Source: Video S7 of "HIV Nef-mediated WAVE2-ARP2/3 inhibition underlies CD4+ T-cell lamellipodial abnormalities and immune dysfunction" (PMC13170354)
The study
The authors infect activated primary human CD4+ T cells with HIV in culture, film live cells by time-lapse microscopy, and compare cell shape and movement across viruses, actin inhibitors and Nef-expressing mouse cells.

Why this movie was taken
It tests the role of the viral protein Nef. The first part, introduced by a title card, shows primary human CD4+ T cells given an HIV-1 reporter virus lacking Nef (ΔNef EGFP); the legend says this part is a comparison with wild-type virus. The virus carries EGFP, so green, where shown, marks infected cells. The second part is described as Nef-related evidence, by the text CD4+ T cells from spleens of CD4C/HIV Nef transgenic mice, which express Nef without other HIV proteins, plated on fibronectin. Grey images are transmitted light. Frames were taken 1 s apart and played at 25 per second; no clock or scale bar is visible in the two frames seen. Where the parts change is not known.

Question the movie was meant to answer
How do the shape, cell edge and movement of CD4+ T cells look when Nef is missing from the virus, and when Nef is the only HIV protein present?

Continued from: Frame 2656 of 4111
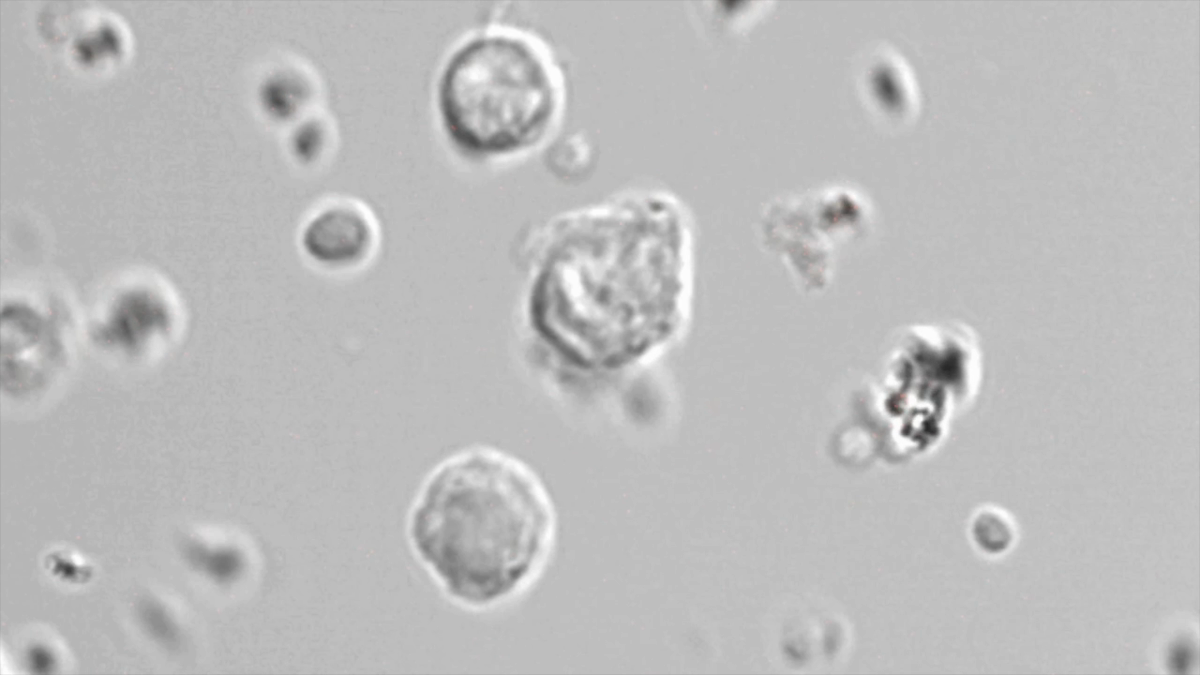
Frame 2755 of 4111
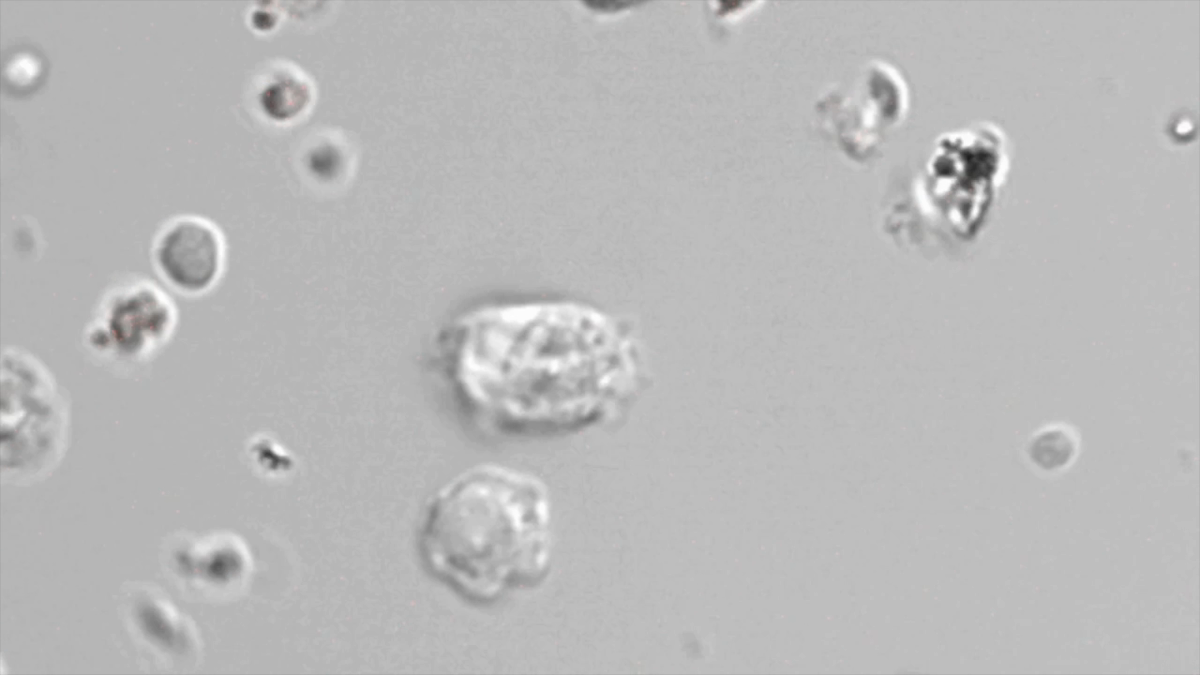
The presumed Nef-transgenic cells keep rebuilding their edges, but protrusion does not always produce travel. The largest cell moves a little under a body length toward its neighbour without reaching it. It throws veils out on the neighbour-facing and adjoining side while a fine thread, probably a retraction fibre, trails from the opposite margin. It then loses most of the veil and rounds up, before re-extending into a blunt oval with ragged ends. Alternating Rac–Arp2/3-driven protrusion and myosin II contraction would explain this cycle.

The neighbour, previously almost smooth, raises a small bump that becomes folded, curling flaps, mostly on one side, yet its body barely shifts. Its ruffles probably form without enough adhesion or contractile coupling to pull it forward. That would suit Nef disturbing polarity, but weak fibronectin attachment is equally possible.

The dark debris clump now drifts away in the opposite direction to the large cell, while a granular body elsewhere stays put, so a uniform current does not account for that cell's movement.

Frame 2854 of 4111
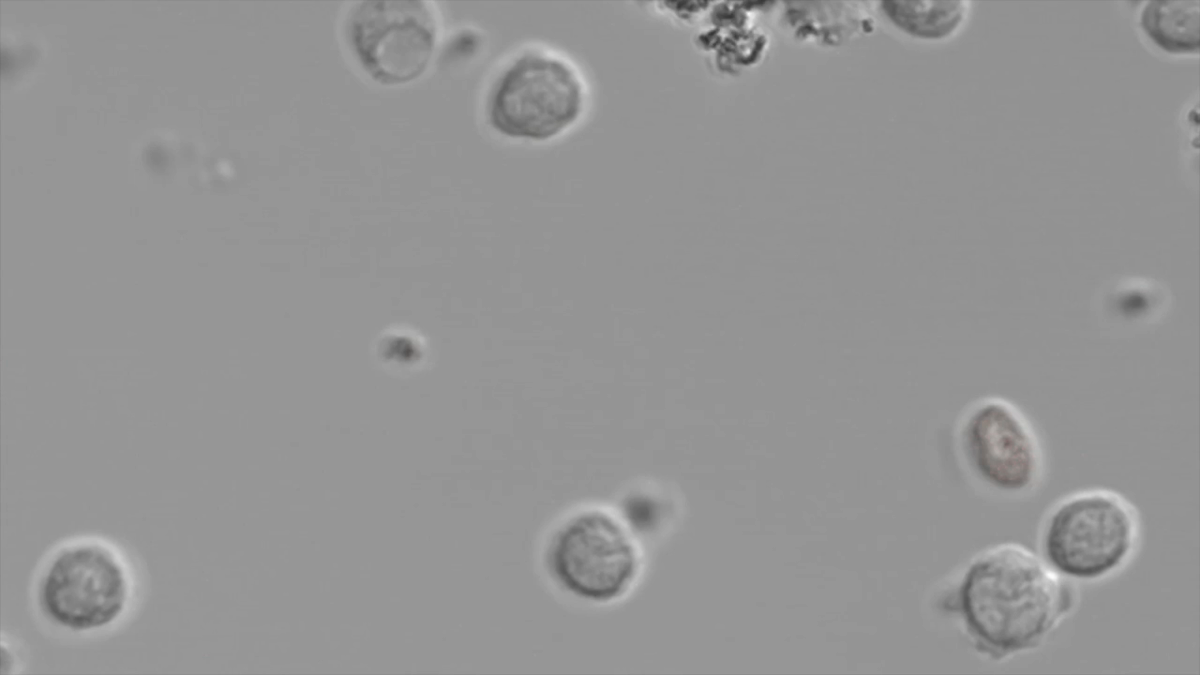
The large presumed Nef-transgenic cell relocates its protrusion rather than losing it. A folded bulge at one end opens into a very thin veil, and the protruding zone then sweeps around that end until a pleated sheet juts from its other corner. Neighbouring patches of cortex probably switch on Rac–Arp2/3 actin in turn, as in travelling actin waves. The body meanwhile pinches into two lobes and then lengthens into a bent form, suggesting myosin II squeezing material through a waist. It shifts only about a third of its length toward the veil, but against loose bodies drifting the other way, which favours active crawling.

Its neighbour comes close to or touches it, curls a flap, then becomes smoother and rounder with little displacement, though a focus shift may hide fine ruffles.

The current field is different: most cells are smooth and round, while one beside a neighbour bears small frills. They could be resting or weakly attached cells. Their genotype is unmarked, so they cannot serve as a control.

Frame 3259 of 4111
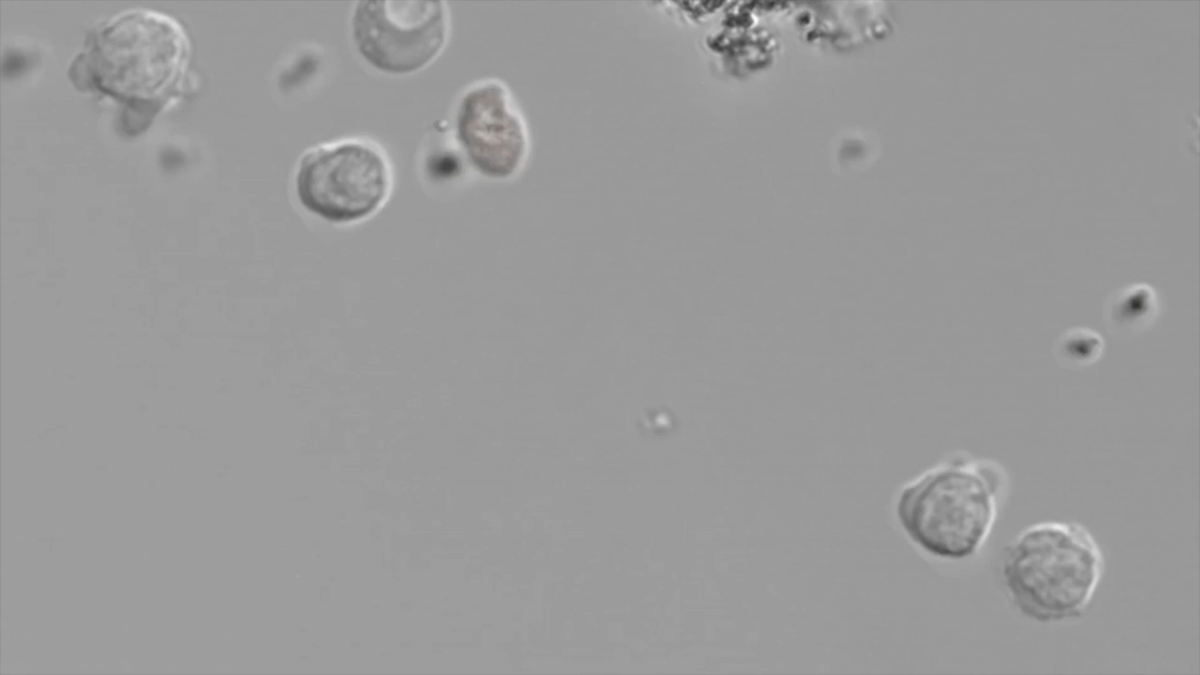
The presumed Nef-transgenic cells are mainly being carried here, not crawling. Ruffled, smooth and newly arriving cells, and a small oval body whose haemoglobin-like absorption suggests an erythrocyte, all travel broadly the same way, while a ring-shaped cell and a debris clump stay put. Weak fibronectin attachment probably lets flow sweep or roll them. The frilled cell drifts fastest, but its greater size could explain that, so displacement alone, including in my earlier notes on this part, is weak evidence of migration.

Protrusion continues regardless. The frilled cell first raises a pointed, folded veil, which becomes a granular neck carrying two smooth, spherical, organelle-free lobes, and within tens of frames it draws them in. Clear lobes then recur, often on the same side as the drift, before frills and lobes appear on opposite sides and around the margin. Rac–Arp2/3 actin probably builds the veils, while the spheres look like blebs inflated by myosin II pressure where the membrane has come loose from the cortex. Repeated one-sided blebbing would suit a disturbed front, but detachment or early damage could also cause it, and rolling could move a lobe around the outline. One round neighbour turns angular and lightly folded while another stays smooth, so edge activity varies between cells.

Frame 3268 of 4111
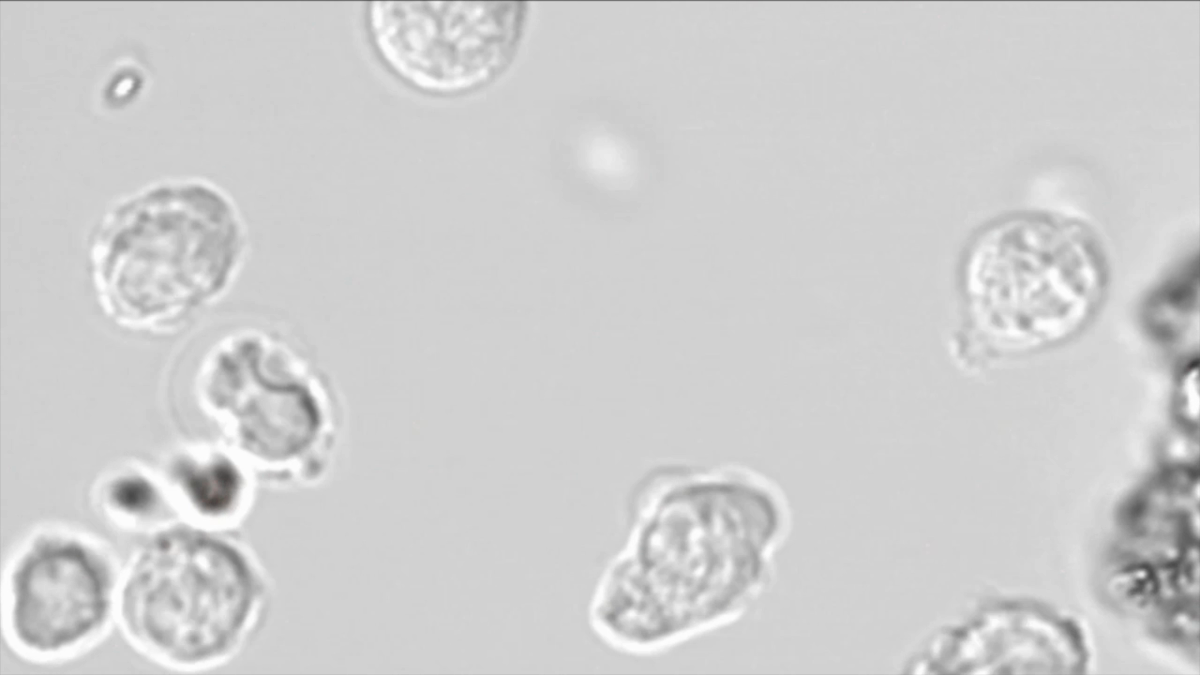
The presumed Nef-transgenic cells remodel their edges within a couple of frames while their bodies barely change, which favours active cortical actin over drift alone. Just before the field changes, one cell's rounded flap becomes a peaked fold with a wider veil around it, while its centre hardly moves. Its frilled neighbour shifts toward it and narrows the gap, but the large flapped cell moves a similar way, so flow may still carry them. That cell loses its downward flap and shows a veil on another side; Rac–Arp2/3 actin could rebuild it there, or the cell may have rolled.

The new field adds variety: a two-lobed cell with a waist and thin marginal veil, a round cell with a small knobbly, uropod-like appendage, and mostly round, crinkled cells. One cell has a dark, indented interior inside a thin surrounding rim, perhaps a spread veil, a segmented nucleus or early death. Spleen preparations can include myeloid cells, so I would not count it as a T cell. With almost no change yet in this field, its motility cannot be judged.

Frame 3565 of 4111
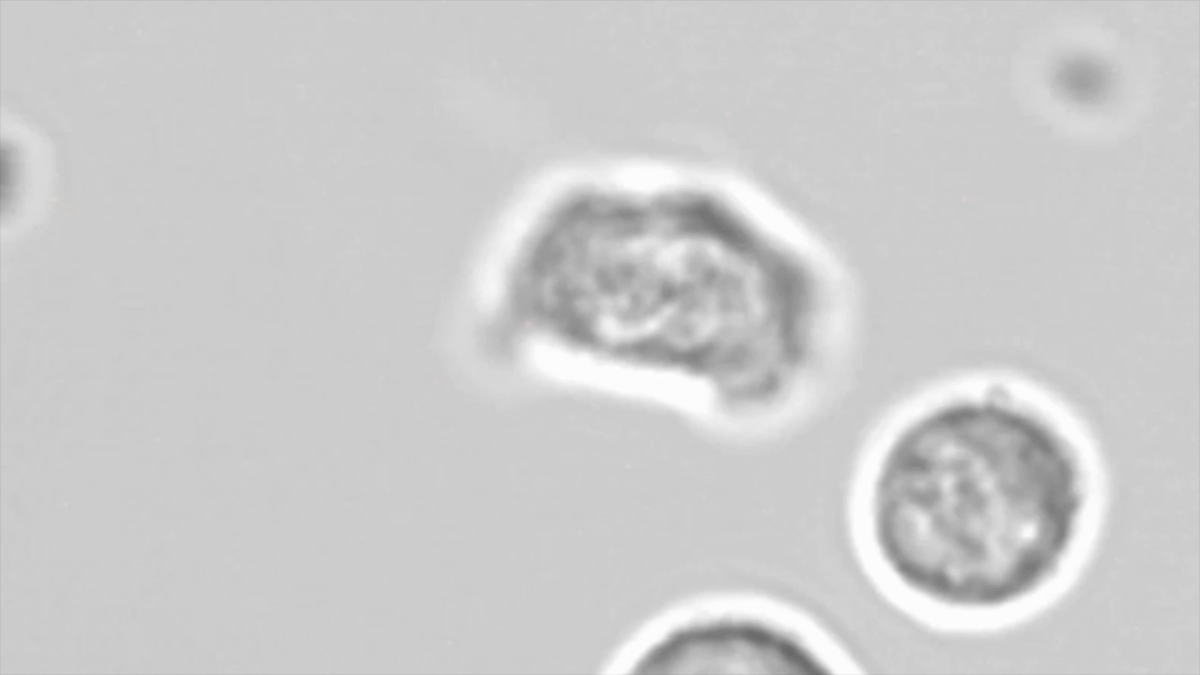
The presumed Nef-transgenic cells are sorting into those that hold position and those that drift, and reshaping occurs in both. One holds roughly its place while neighbours drift past, so it is probably adherent. It goes from round and crinkled to elongated, with a bulbous uropod-like knob opposite a thin veil, then pulls in the knob and narrows the veil to a spike that broadens into frills. The spike points down-drift, unlike an upstream tether stretched by flow; Rac–Arp2/3 protrusion with myosin II retraction fits better. The two-lobed cell becomes oval, wedge-shaped, then angular with side flaps, but much of its travel parallels smooth round cells, so it is not clear migration.

The thin-rimmed cell drifts too and keeps its smooth rim, favouring a swollen, dying cell over a spread veil.

In the newer field, an elongated cell steers its protrusion. A thin veil at one end moves step by step round the adjoining shoulder, and clear lobes and sheets then open at the side nearest a round neighbour. The opposite, smooth end stays recognisable as a rear, so the long axis turns by roughly a right angle, leaving an arched body. Because that rear is kept, rolling explains this less well than Rac–Arp2/3 activity shifting along the cortex. The round neighbour briefly stretches into a teardrop and rounds up again. A Nef effect still cannot be separated from normal variation.

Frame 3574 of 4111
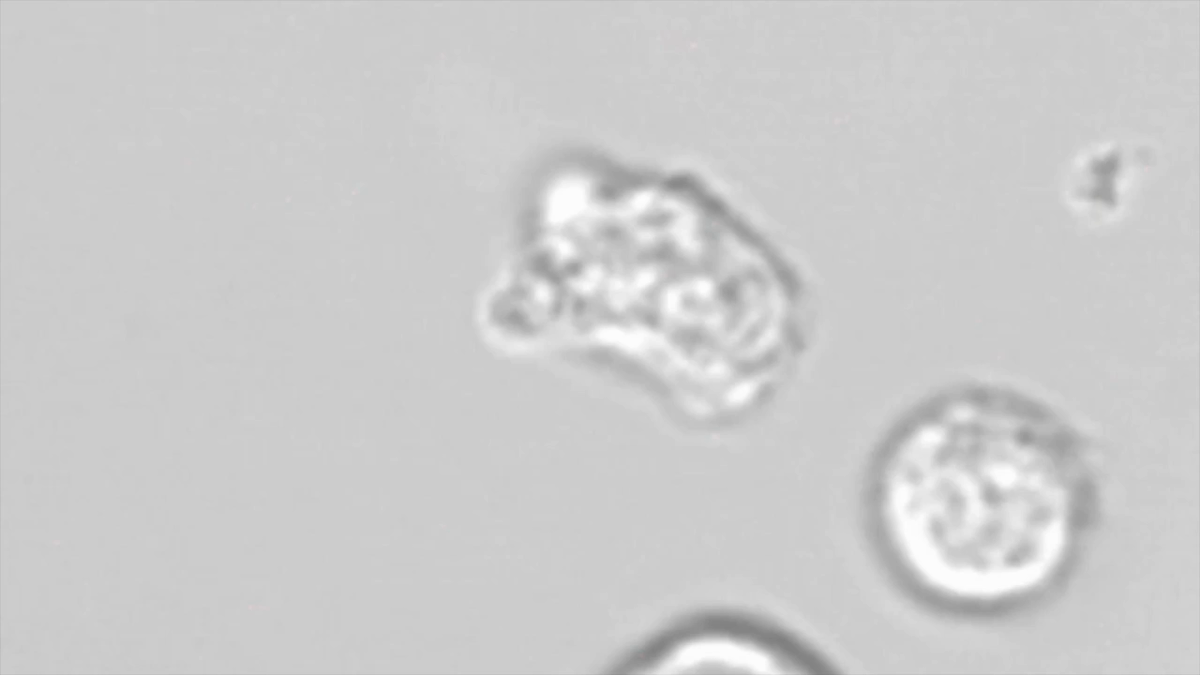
The arch-shaped, presumed Nef-transgenic cell holds its place and its concave edge, and most of its apparent change comes from a focus shift that reverses the contrast at cell borders. The sharper plane resolves a rounded, granular knob at one end of the concave side, where only a faint smudge lay before, so the knob probably already existed. Beside it, a pale lobe now stands out across a notch. The lobe could be a thin Rac–Arp2/3-driven sheet or a bleb filled by myosin II pressure; whether it grew in these few frames is uncertain.

The round neighbour also stays put, but its margin looks rougher and slightly frilled on one side, supporting my suspicion that defocus was hiding ruffles. Roundness here therefore need not mean a quiet cortex.

A small debris particle shifts by about half a cell width while both cells stay, so drift is not carrying them noticeably here, perhaps because they adhere to fibronectin.

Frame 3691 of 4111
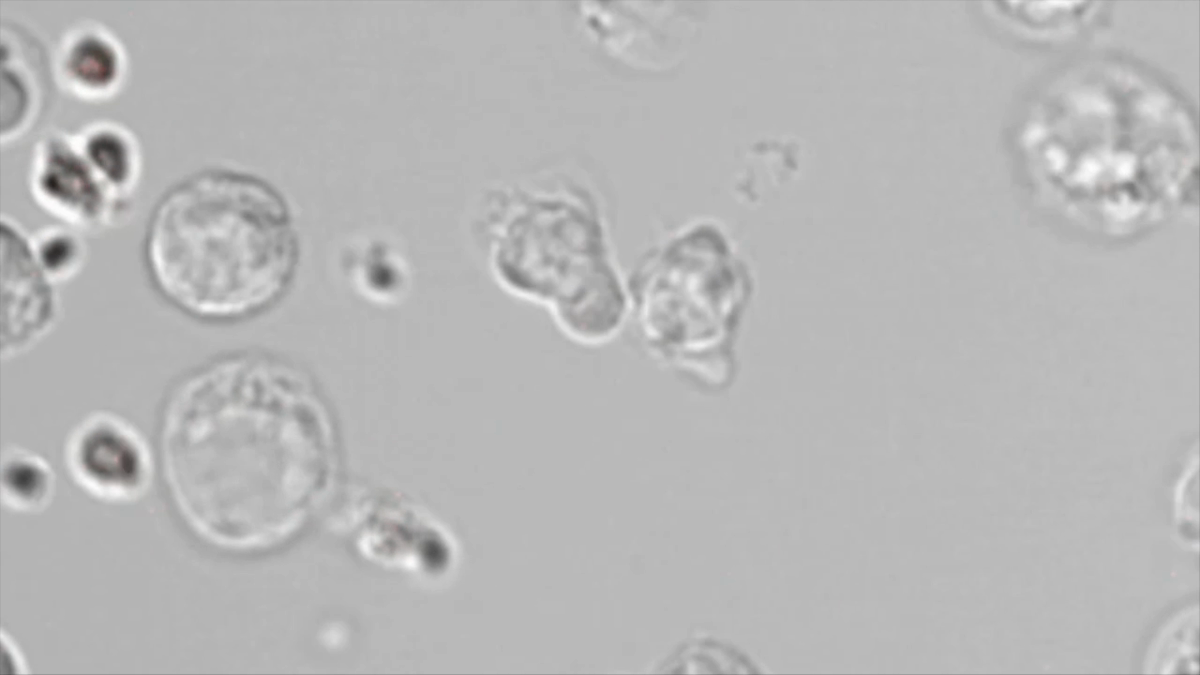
The presumed Nef-transgenic cells now include a touching pair that keeps remodelling its edges while being carried along. In this new field the pair shifts more than a cell width, the same way as a smooth round cell and a large granular cell, though less far, so loose fibronectin adhesion may be slowing them. One partner keeps its frills, probably Rac–Arp2/3-driven, on the side away from both its neighbour and its direction of travel, so its ruffles are not leading a crawl.

That partner tapers toward the contact, then ends with a waist and a smooth lobe beside a narrow gap, suggesting myosin II squeezing and perhaps loosening contact. The other goes from round with a pale lobe to several rounded knobs, then angular with a small tail. The knobs look more like pressure-driven blebs than sheets, though early death could also cause them.

A larger swollen cell stays put with its granular cap unchanged; it may be dying or myeloid. Ruffling without directed travel would fit Nef, but still lacks a control.

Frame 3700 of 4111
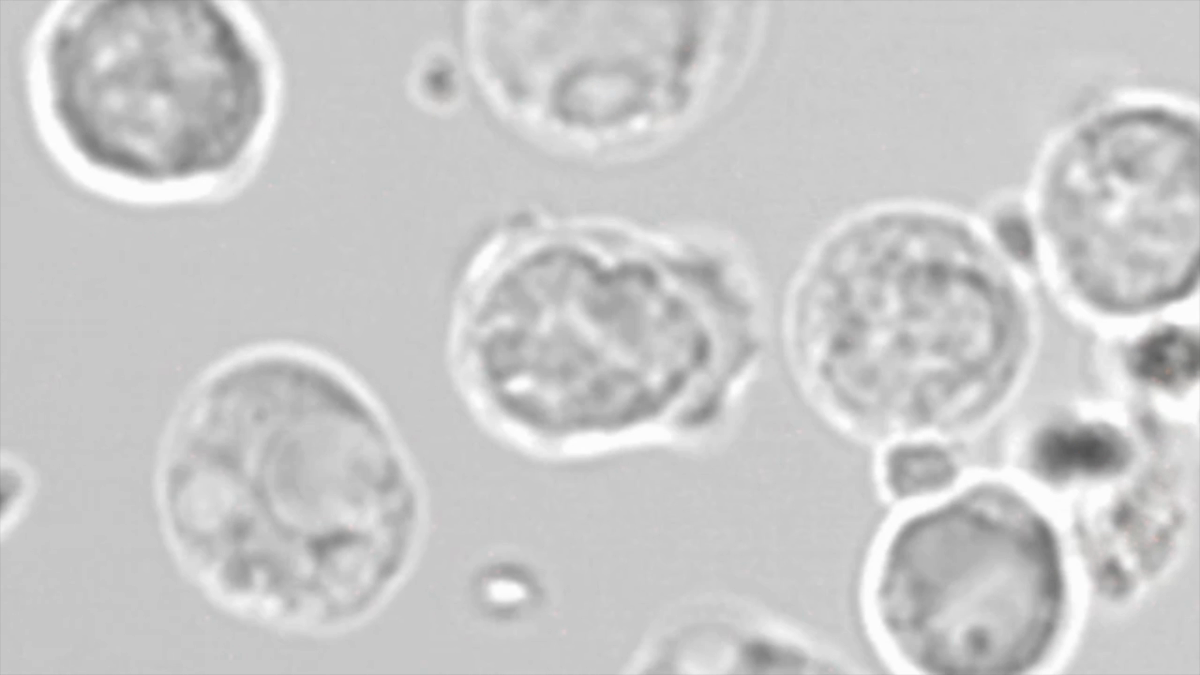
The presumed Nef-transgenic cells again differ in how active their edges are, now in a new field. One cell carries a folded, peaked veil on the side facing a round neighbour, without touching it, and only a small bump on the opposite side. Rac–Arp2/3 actin probably builds this one-sided sheet. That makes the cell asymmetric, but its body stays oval with no drawn-out uropod, so protrusion may not be matched by myosin II-driven rear contraction. Its body barely shifts over these few frames, too short a time to judge crawling.

The surrounding cells are mostly smooth and round. One is swollen, with large vacuole-like spaces, and another has a clear rim around granular contents and a ring-shaped inclusion; they could be dying or myeloid. Dark bodies and granular remnants beside other cells also suggest death in the preparation, so roundness here may reflect poor viability rather than Nef. The field appears more magnified, so cell sizes cannot be compared with the previous pair.

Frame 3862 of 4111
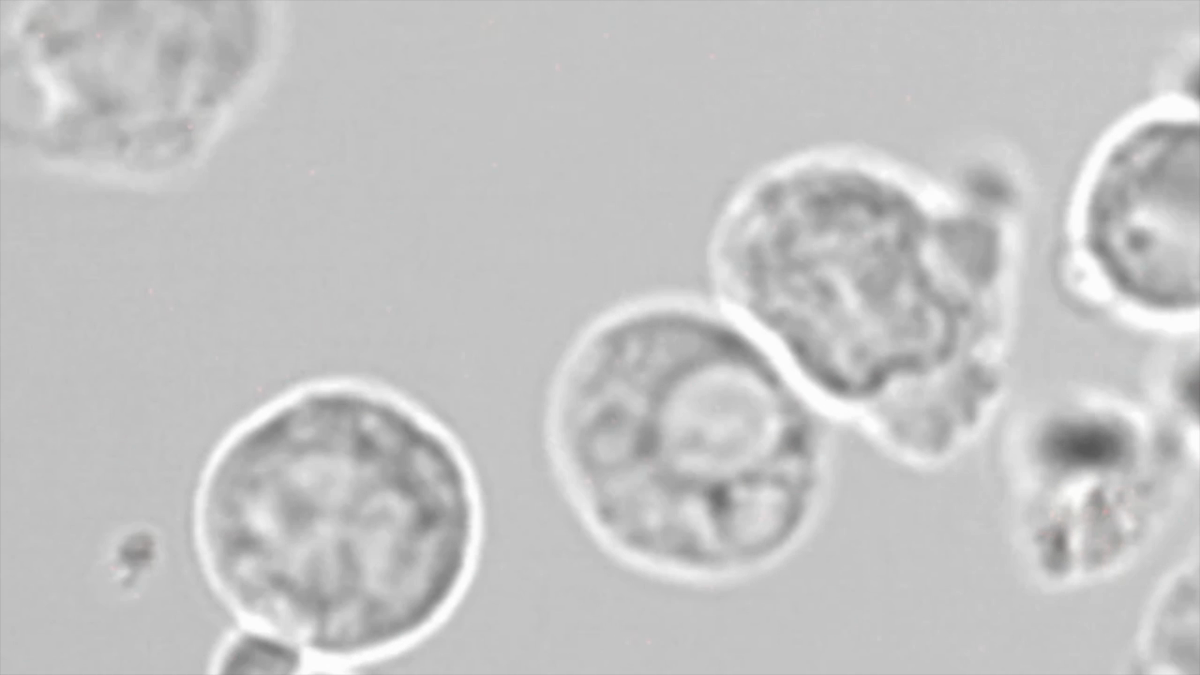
The most active presumed Nef-transgenic cell repeatedly builds and dismantles protrusions without settling into a crawling shape. Its one-sided veil rises to a peak and spreads into a broad ruffle, then collapses to leave the cell compact. The cell next stretches toward a blunt, out-of-focus bulb, raises separate knobs around much of its margin, and ends with a wide frilled sheet on one side. Rac–Arp2/3 actin probably builds the sheets, while the knobs may be myosin II-driven blebs. The return of a broad veil argues against irreversible death.

Most cells drift the same way past a stationary debris clump, so travel is again poor evidence of crawling. The active cell lags at first while its vacuolated neighbour catches up, suggesting transient adhesion, then is displaced quickly. The two touch, part and touch again; both broad veils face away from the contact, but also down-drift. The neighbour keeps a smooth rim. Unstable polarity would suit Nef, but weak adhesion could produce it too.

